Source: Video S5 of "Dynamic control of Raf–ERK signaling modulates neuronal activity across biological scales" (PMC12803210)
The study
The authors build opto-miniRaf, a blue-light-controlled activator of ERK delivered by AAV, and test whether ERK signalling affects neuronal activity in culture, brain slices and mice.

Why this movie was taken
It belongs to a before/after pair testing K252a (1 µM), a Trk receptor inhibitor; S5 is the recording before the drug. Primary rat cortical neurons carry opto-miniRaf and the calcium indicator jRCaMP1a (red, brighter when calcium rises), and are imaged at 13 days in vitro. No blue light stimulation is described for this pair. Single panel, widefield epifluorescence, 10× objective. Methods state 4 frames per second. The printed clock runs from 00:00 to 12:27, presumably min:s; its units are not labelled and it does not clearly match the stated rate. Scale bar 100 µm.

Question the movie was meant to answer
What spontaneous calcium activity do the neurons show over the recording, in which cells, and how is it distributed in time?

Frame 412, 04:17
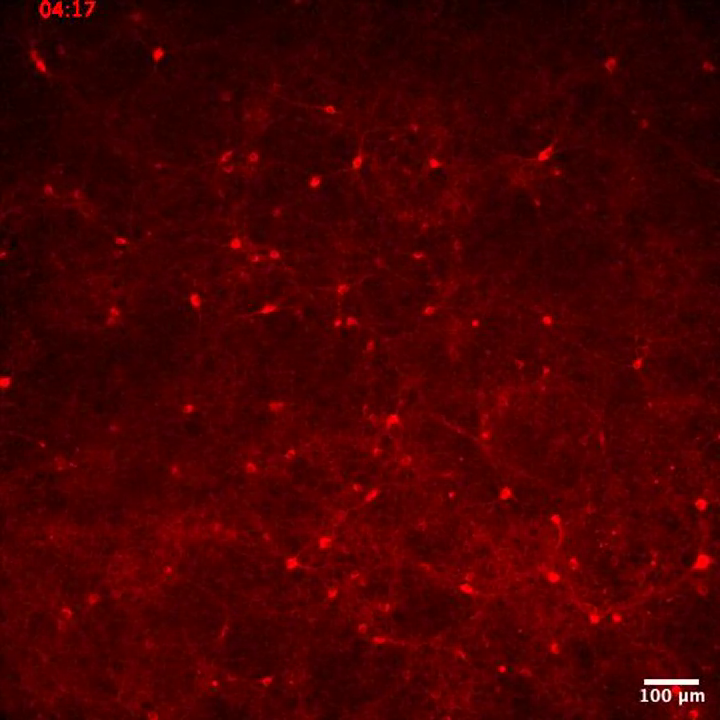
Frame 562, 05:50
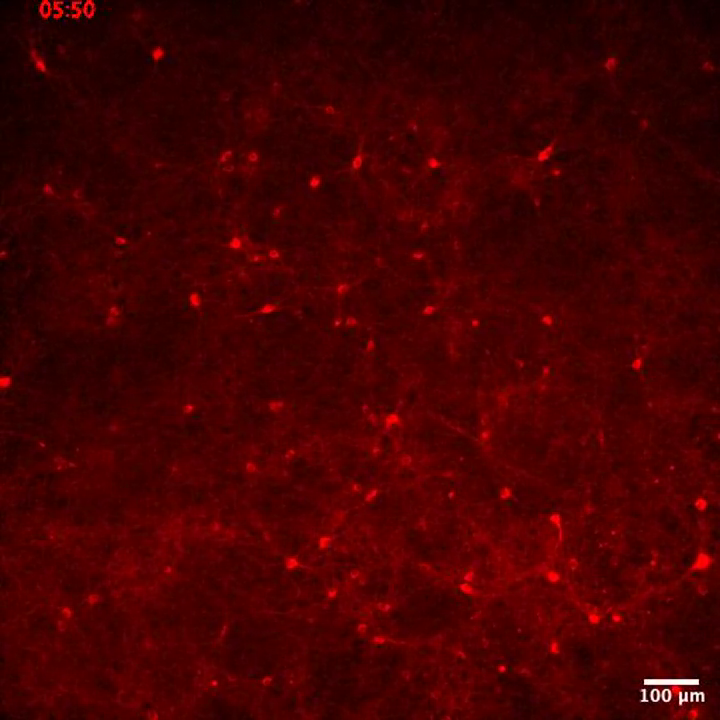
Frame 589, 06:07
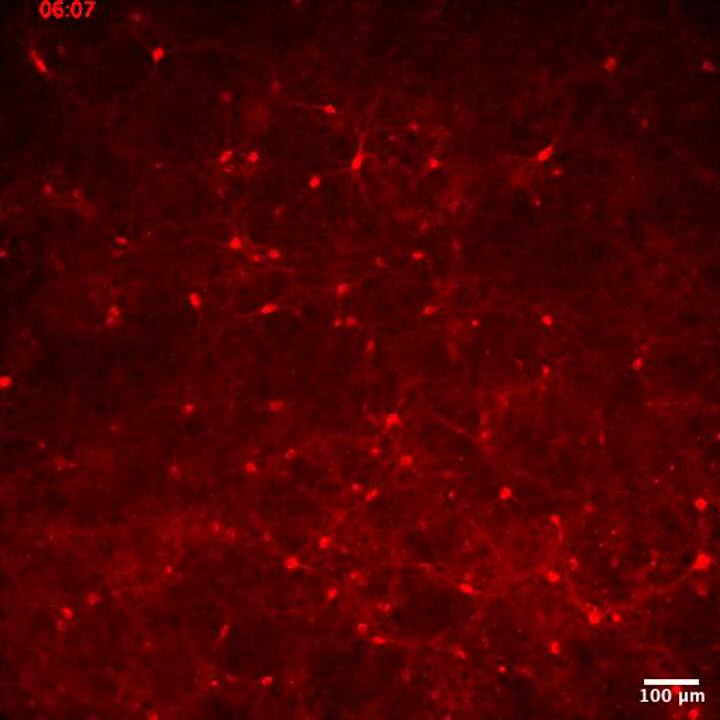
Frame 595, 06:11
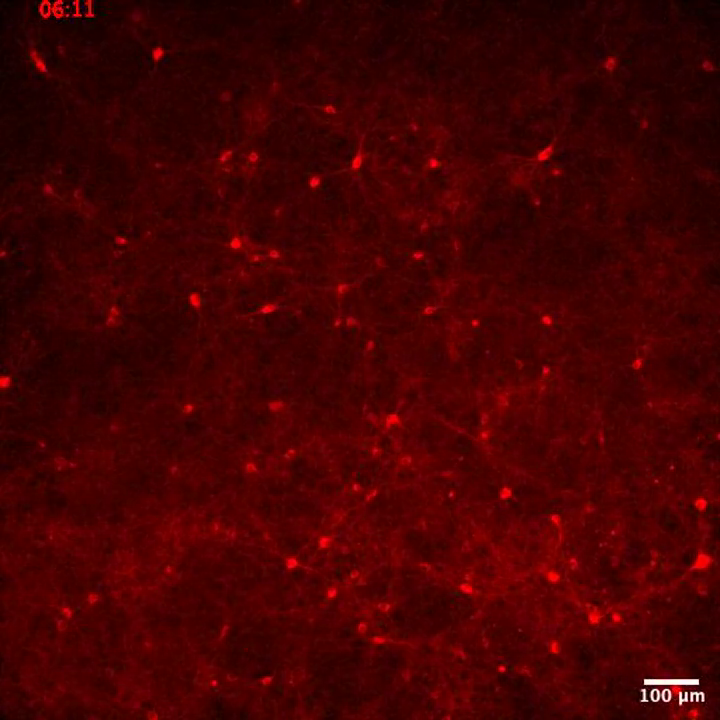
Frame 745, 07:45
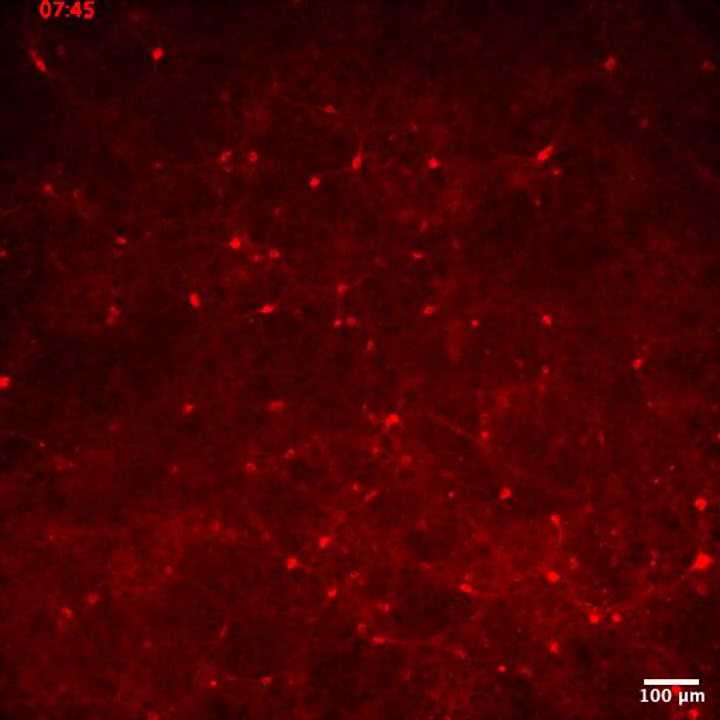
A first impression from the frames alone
Two groups of neurons discharge in turn, and simple refractoriness does not explain it. Seen (notes): the upper pair rises at 03:25, 03:57 and 07:03 while the soma below the star-shaped cell stays low. The reverse happens at 06:57 and 07:13. Both join at 06:07, 08:00 and 08:18. Some misses follow a recent strong response by the same cell (spindle neuron 02:25 then 02:37; 10:03 then 10:26). However, the spindle neuron also fires at 01:18, 01:33 and 01:48, and at 08:00, 08:07 and 08:18, so recent firing alone does not exclude it. Inference: the groups may be semi-independent recurrent assemblies that are sometimes linked, perhaps gated by inhibition or by variable coupling. The notes found the pair's residual correlation high here and low in the matched recording of the same field, so the grouping may depend on network state.

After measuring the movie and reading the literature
Neuron subsets join bursts separately, not strictly alternating
In one culture recorded after the drug K252a, two upper neurons fire together twice as often as chance and coincide with cells lower in the field about half as often as chance, but there is no strict turn-taking between two closed groups.

The first reader saw an upper pair of neurons and cells lower in the field firing at different moments and proposed two groups discharging in turn. What did not hold comes first. The named lower soma is independent of the spindle neuron (10 joint bins, 10.7 expected). The nine lower cells are no more cohesive than ordinary neighbourhoods, and neither the pair link nor the segregation is significant in the other recording of this field. One of three "pair alone" moments, 03:25, also had a lower-soma response.

What did hold: four of the five "one without the other" moments are real (seen in a check for 06:57, 07:03 and 07:13). The two upper cells share 22 bins where 10.6 are expected, in both halves. Tested as a set, the lower cells do tend to be quiet when the pair fires: 12 shared bins against 22.6, 17 of 18 cross pairs negative, in both halves. This is preferential separation with joint bursts, and five of 84 other neighbourhoods are as separate from the pair, so the lower region is not a special partner.

The pattern is part of something broader. Among 109 active regions, 138 of 5715 distant pairs share bursts beyond chance, against at most 18 in the null; the excess persists beyond 300 px and the pair structure repeats between halves (r 0.30). Three modes exceed the null, so the subsets are several and graded. Firing lowers a cell's chance of joining soon afterwards, but including that history leaves the pair and the field structure in place. The cause, whether shared input, recurrence or inhibition, is untested.

The movie is the after-K252a recording: 27 of 31 bursts in the right-hand raster of Fig. 3D match it, against nine for media-5. Structure is weaker before the drug in the same cells, and matching signal-to-noise removes about half of that difference. But this is one pair of recordings, and media-7, a baseline without drug, shows the strongest structure of six movies. A drug effect cannot be claimed.

The paper reports burst frequency, amplitude and duration and plots this raster; I found no subset analysis. Selective, often dispersed sub-populations in bursts of rat cortical cultures are already described (PMC4815764, opened). This is an ordinary case, worth following only with replicate drug pairs at matched brightness, faster imaging and blockers of inhibition.

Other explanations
1. Two semi-independent recurrent assemblies that discharge in turn (the title): about 0.1. For: 12 vs 22.6 joint bins, 17 of 18 cross pairs negative, both halves. Against: lower set not cohesive, named soma neutral, joint bursts occur, three modes rather than two, absent in media-5.

2. Own refractoriness or shared recovery alone: about 0.08. For: history weights are negative for all three cells; the spindle joins 28% of 18 bursts at 2-3 bins after its own onset vs 64% of 14 and 54% of 13 later. Against: pair and field structure survive the history term. A contributor.

3. Optical overlap, drift, bleaching, codec: about 0.07. For: bleaching (76.6 to 65.6), video compression, near pairs in one another's neurites. Against: local background subtracted, drift at most 1 px, effect persists beyond 300 px and in higher-contrast regions, same result with finer rate normalisation.

4. Grouping depends on K252a or network state: about 0.15 (overlaps the main reading). For: same 75 cells, z SD 1.38 here vs 1.13 in media-5, odd/even r 0.34 vs 0.11; the control pair media-1/2 is unchanged. Matching signal-to-noise cell by cell removes only about half of the difference (1.25, range 1.22-1.30; r 0.25, range 0.20-0.30; 20 runs). Against: amplitude/noise 9.3 vs 5.7; media-7, a baseline without drug, has the strongest structure (0.43); one pair per condition.

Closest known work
PMC4815764 (Yada et al. 2016; opened) is the nearest: dissociated rat cortical cultures at about 3 weeks on a 4096-site array; bursts decompose into sub-populations, some localized and some dispersed, with one recruited in some bursts and not others, and burst classes that appear in runs. Same: culture type, selective and partly dispersed recruitment. Differs: electrical, millisecond order within bursts, no drug. What is left as new here: only the calcium view at DIV13 and a possible, unreplicated difference after K252a.

PMC5567348 and PMC12497734: not opened, search listings only (burst patterns in cortical cultures; activation sequences between built clusters). Searches on Trk block and network activity showed no paper on burst subsets, but cover titles and abstracts only.

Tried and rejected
Raw trace correlations (median 0.45; split-half 0.83) reflect common activity and were not used. A swap shuffle returned nothing; a fitted-margin null replaced it. My first reading, that pair and lower cells are simply independent, was based on the named soma only; the set test showed below-chance overlap and I changed it. My first noise test suggested signal-to-noise explains most of the difference from media-5; exact matching shows about half. Residual correlations do not make the soma's nearest neighbours its group (0.08, -0.03, -0.05). Excess pairs with z<-3 (0.7% vs 0.05%) are not evidence of inhibition. Bins with both pair cells and the lower set active number 7 vs 7.4 in the null; only relative to the pair's many joint bins is the share low (0.32 vs 0.67).

